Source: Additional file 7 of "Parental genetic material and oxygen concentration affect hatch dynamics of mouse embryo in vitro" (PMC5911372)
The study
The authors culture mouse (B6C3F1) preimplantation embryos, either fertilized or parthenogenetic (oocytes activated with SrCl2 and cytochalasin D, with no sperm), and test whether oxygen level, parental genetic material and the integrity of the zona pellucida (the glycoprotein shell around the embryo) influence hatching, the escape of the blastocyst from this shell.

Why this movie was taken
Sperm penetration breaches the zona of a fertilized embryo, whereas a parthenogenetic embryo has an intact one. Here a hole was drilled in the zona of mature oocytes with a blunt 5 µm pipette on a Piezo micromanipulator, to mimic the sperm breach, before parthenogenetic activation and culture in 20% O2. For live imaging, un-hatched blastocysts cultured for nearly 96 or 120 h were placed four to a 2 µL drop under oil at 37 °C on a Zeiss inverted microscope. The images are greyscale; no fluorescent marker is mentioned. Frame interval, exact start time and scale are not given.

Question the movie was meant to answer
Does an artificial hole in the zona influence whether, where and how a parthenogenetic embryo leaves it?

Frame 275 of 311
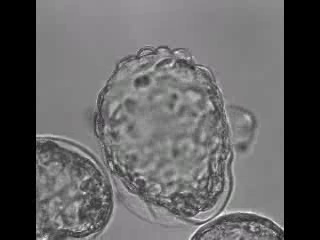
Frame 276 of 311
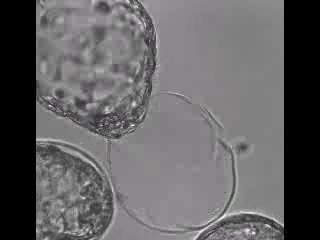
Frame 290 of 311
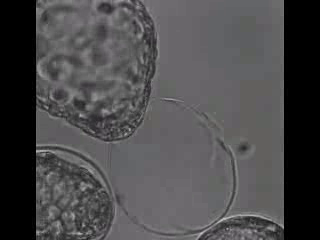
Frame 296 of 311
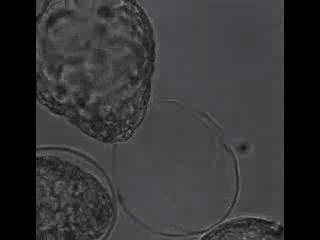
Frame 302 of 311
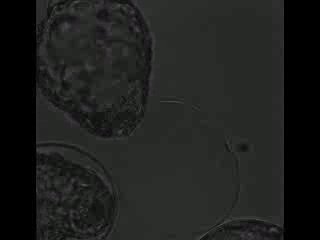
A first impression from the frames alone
The empty shell seems to show two interruptions, so the main exit and the vesicle site may be different openings. After exit, an arc of wall remains between the broad open side next to the embryo and a smaller interruption with overlapping ends where the vesicle stood. The embryo lies outside the first, not the second. One reading is that the vesicle site is the original small breach while the body left through another tear. The other is one long opening whose rim crosses the focal plane twice. Which is right bears directly on whether the hole set the exit site. Part of the wall is faint and hidden by the embryo.

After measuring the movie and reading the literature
Empty embryo shell shows two breaks, as published
After one mouse embryo escaped, its empty shell showed a small break where cells had earlier poked out and a larger opening where the body left, which fits the authors' own statement that it hatched away from the drilled hole, although one flat image cannot show whether the two openings join.

A mouse blastocyst must leave its glycoprotein shell. Here the shell was drilled at the oocyte stage, and the question is whether the embryo used that hole. The test that would settle it, a focal stack of the empty shell, cannot be run, and the drilled site is unmarked. Everything below rests on one embryo.

The two breaks are in the image. Wall contrast falls from about 60 on the intact right side to 8-9 at 35-37 degrees, within empty-lumen noise, and returns as an arc to about 97 degrees. The ends at the small break are offset and the lower one bends inward. The wall is lost again near 98-104 degrees, and the embryo covers the shell from there to 158 degrees, so the main opening's width is hidden. The same tracing on a fertilized embryo's empty shell finds continuous wall and one gap. The undrilled parthenogenetic shell also shows one, but is partly out of frame.

Do the breaks join? Before exit, cells herniated at about 25-55 degrees. When the shell gave way, bare scalloped cells appeared at 100-150 degrees while the nearer arc stayed smoother in frames 174-195 and again in 232-250. That favours two openings. Three measurements go the other way. The first bulge, at frame 173, peaked at 85-90 degrees and extended to the edge of the neck. The nearer arc became nearly as rough as the exit at frame 224, and rougher at 270. And the arc left after exit has a patch at 73-80 degrees no stronger than noise. I therefore put two separate openings at about 65%, and one opening joined out of focus at about 30%. That the herniation site is the drilled hole, and that pressure release retracted the neck, are untested inferences.

The source paper already states the main point: drilled blastocysts did not come out of the artificial breach but 'hatched out from another place of ZP suddenly and quickly', citing this movie. Fig. 4 marks small emergences but does not count openings in the shells. The two breaks are not described, yet they only bear on a published claim. Related mouse work reports that small openings start hatching early and often trap the embryo, and that embryos with several small hatching points occur. The observation is real, the reading unsettled, and the conclusion already in the source paper.

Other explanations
1) One long opening or tear joining both sites out of the focal plane, the wall between being a tongue: about 30%. For: first bulge reached the neck's edge, arc lifted about 15-28 px beyond the zona circle, weak patch at 73-80 deg. Against: bare cells appeared first at 100-150 deg, and the nearer arc stayed smoother in frames 174-195. 2) Optical or compression effect on intact wall at the small break: about 5%. Against: radially offset, inturned ends, constant position, contrast 60 to 8-9, none in the control shell traced. 3) The herniation site is a spontaneous hatching point, not the drilled hole (about 10%, compatible with either geometry). For: embryos with multiple small hatching points exist. Against: the authors state that cells came out through the artificial breach.

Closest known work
PMC5911372 (source, opened) is the nearest: same movie, same conclusion. Left as new: only the geometry of the empty shell in one embryo. PMC3606362 (opened): laser-drilled mouse morulae; small openings give early hatching but more entrapment, and it cites Cohen and Feldberg 1991 (not opened) that embryos with several openings leave by the largest. Same: a small hole starts but does not finish hatching. Differs: all openings artificial. PMC5383253 (opened): mouse time-lapse; embryos with multiple small hatching points were seen and excluded. Differs: fertilized, undrilled. PMC13025827 (opened): human blastocysts with two drilled openings hatched by the first. Differs: both artificial. PMC8564066 (opened): 10 um piezo holes and mouse hatching; no second site in the passages read. PMC7015891 (opened): word search for a second site or hole gave no match.

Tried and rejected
My earlier reading that the exit bulge began at 105-150 deg, cleanly 80-100 deg from the neck: rejected, because the frame 173 bulge peaked at 85-90 deg and reached the neck. My earlier claim that the arc between stayed smooth until frame 250: narrowed, because it roughened at 215-224 before smoothing again at 232-250. Codec noise as the cause of the small break: contrasts compared with lumen and outside nulls. Persistence over 20 frames as independent evidence: near-duplicates found. Automatic trace of the file 3 shell: contaminated by the embryo and frame edge, judged by eye. One failed circle fit in file 2. Micrometre sizes: the movie has no scale.

